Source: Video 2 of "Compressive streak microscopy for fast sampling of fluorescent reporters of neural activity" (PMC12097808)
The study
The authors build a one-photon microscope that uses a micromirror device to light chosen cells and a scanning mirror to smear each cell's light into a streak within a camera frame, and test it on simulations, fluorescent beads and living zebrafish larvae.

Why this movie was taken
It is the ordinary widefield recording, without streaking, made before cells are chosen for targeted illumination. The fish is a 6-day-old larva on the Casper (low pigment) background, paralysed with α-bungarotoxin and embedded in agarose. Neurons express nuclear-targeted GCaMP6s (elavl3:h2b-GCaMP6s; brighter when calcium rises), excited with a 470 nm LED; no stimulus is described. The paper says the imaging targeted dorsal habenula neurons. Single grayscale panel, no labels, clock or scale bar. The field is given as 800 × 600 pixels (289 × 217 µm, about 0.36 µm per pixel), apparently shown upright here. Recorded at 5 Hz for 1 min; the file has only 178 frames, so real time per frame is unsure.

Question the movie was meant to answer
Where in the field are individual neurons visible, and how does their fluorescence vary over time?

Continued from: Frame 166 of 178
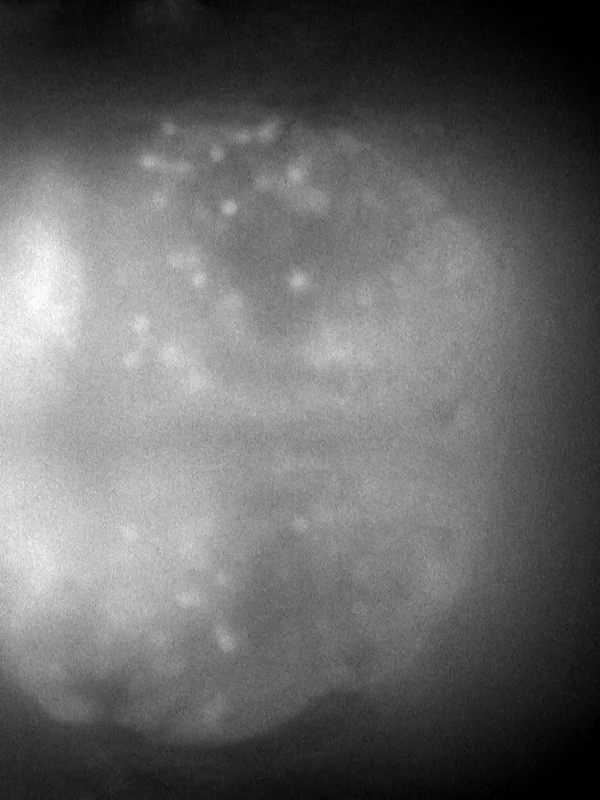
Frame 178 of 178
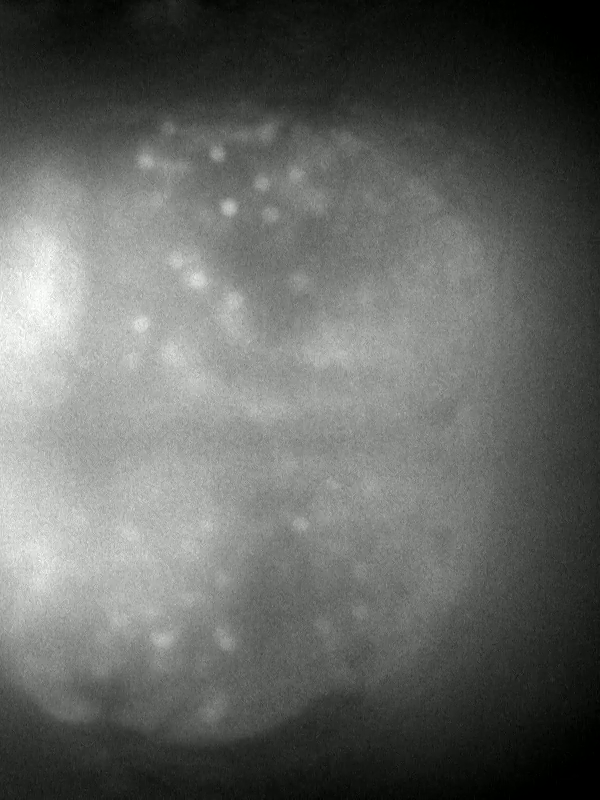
Neurons bordering the first lobe's dark centre, on the side nearer the saturated mass, become more active in steps, while the cell that burst inside that centre quiets. Its GCaMP6s signal falls gradually from about frame 167 to a faint spot by 178, as expected when calcium clears after a burst. One border nucleus strengthens from frames 170–172 and two near it by 176–178. Two more, each roughly 15 µm from an already bright nucleus, emerge at frames 174–178. A cell closer to the saturated mass fades meanwhile, so a field-wide focus or lamp change is unlikely to explain the exchange.

Across the midline, a nucleus near the outer margin brightens by frame 170 and stays bright as a neighbour dims, and the near-midline nucleus rises slightly by 175. Two small cells beyond the dark centre emerge by frames 172–174, then weaken slightly.

No clear new far-end bout begins by 44 frames after the fourth started. Earlier gaps ranged from about 16 to 43 frames, so the silence neither supports nor excludes a recurring drive.

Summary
Neurons in both lobes of the larval forebrain fire in brief, staggered episodes with no stimulus described. Firing admits calcium, which reaches the nucleus and brightens H2B-GCaMP6s; slow clearance and slow indicator kinetics stretch each transient. Mostly at the ends farthest from the saturated mass, groups of neurons entered bouts starting near frames 13, 46, 90 and 133, with a minor episode at 74–80. Within each bout, nuclei rose one after another over several frames, then faded more gradually. The first and third bouts recruited the most far-end cells across the two lobes; the fourth was the most compact, with a knot of adjoining first-lobe cells lit stepwise by frame 141 and faint by 156. Cells around the dark centres or nearer the saturated mass lit after bouts (frames 113–127 and 144–151), but also during the second (51–54) and before the third (85–89). At frame 178 that region was still active and no clear new far-end bout had begun. Gaps between far-end onsets were 16–43 frames, about 3–9 s at 5 Hz, or 5–14 s if the file spans the full minute.

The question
The movie answers this partly. Individual nuclei are visible mainly around the lobe margins, bordering the dark centres, near the midline and in far-end clusters (frames 1, 42, 97, 141, 178). Their fluorescence varies independently: some flare for a few frames to tens of frames, some hold steady, and neighbours can change in opposite directions (33–38, 93–97). One nucleus can fire twice within a bout (frames 13–26).

The field stays registered to about 0.2 µm without a lasting loss of sharpness, so the changes are mostly activity. Deeper cells merge into haze, the saturated mass hides cells within it, and silent neurons may go unseen. Fluorescence traces can be drawn for the sharp nuclei, but not spike counts or a confirmed habenular identity.

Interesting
1. *The far ends of both lobes are recruited together.* Onsets on the two sides rise and fall in step (correlation about 0.6 at zero to one frame of lag, higher than at any other shift). I am fairly confident of this pattern in this fish, less so of its cause: a common input or commissural fibres could produce it. It is notable because two-photon recordings with the same reporter found low covariance among larval habenula neurons (PMC9450562). The LED could contribute, since blue-light onset excites larval habenula (PMC5670518). Test with recordings of many minutes at varied light levels or two-photon excitation, then cut the commissures.

2. *Far-end activity may hand over to cells nearer the saturated mass.* Some bouts were followed by such recruitment, but the timing is no tighter than chance shifts of these traces would often give, and the third bout ran the other way. Confidence is low; independent episodes would look similar. Cross-correlating segmented nuclei over longer volumetric recordings, then silencing one group optogenetically, would test this.

3. *Adjoining cells switch on stepwise.* The knot's cells lit about three frames apart in all and their decays overlapped. It could be a local ensemble with different thresholds under one input. I am confident of the onset order but not of the mechanism, because slow nuclear calcium blurs spike timing and hides any stagger in when firing stopped. Voltage imaging, or single-cell stimulation with synaptic blockers, could separate local excitation from shared input.

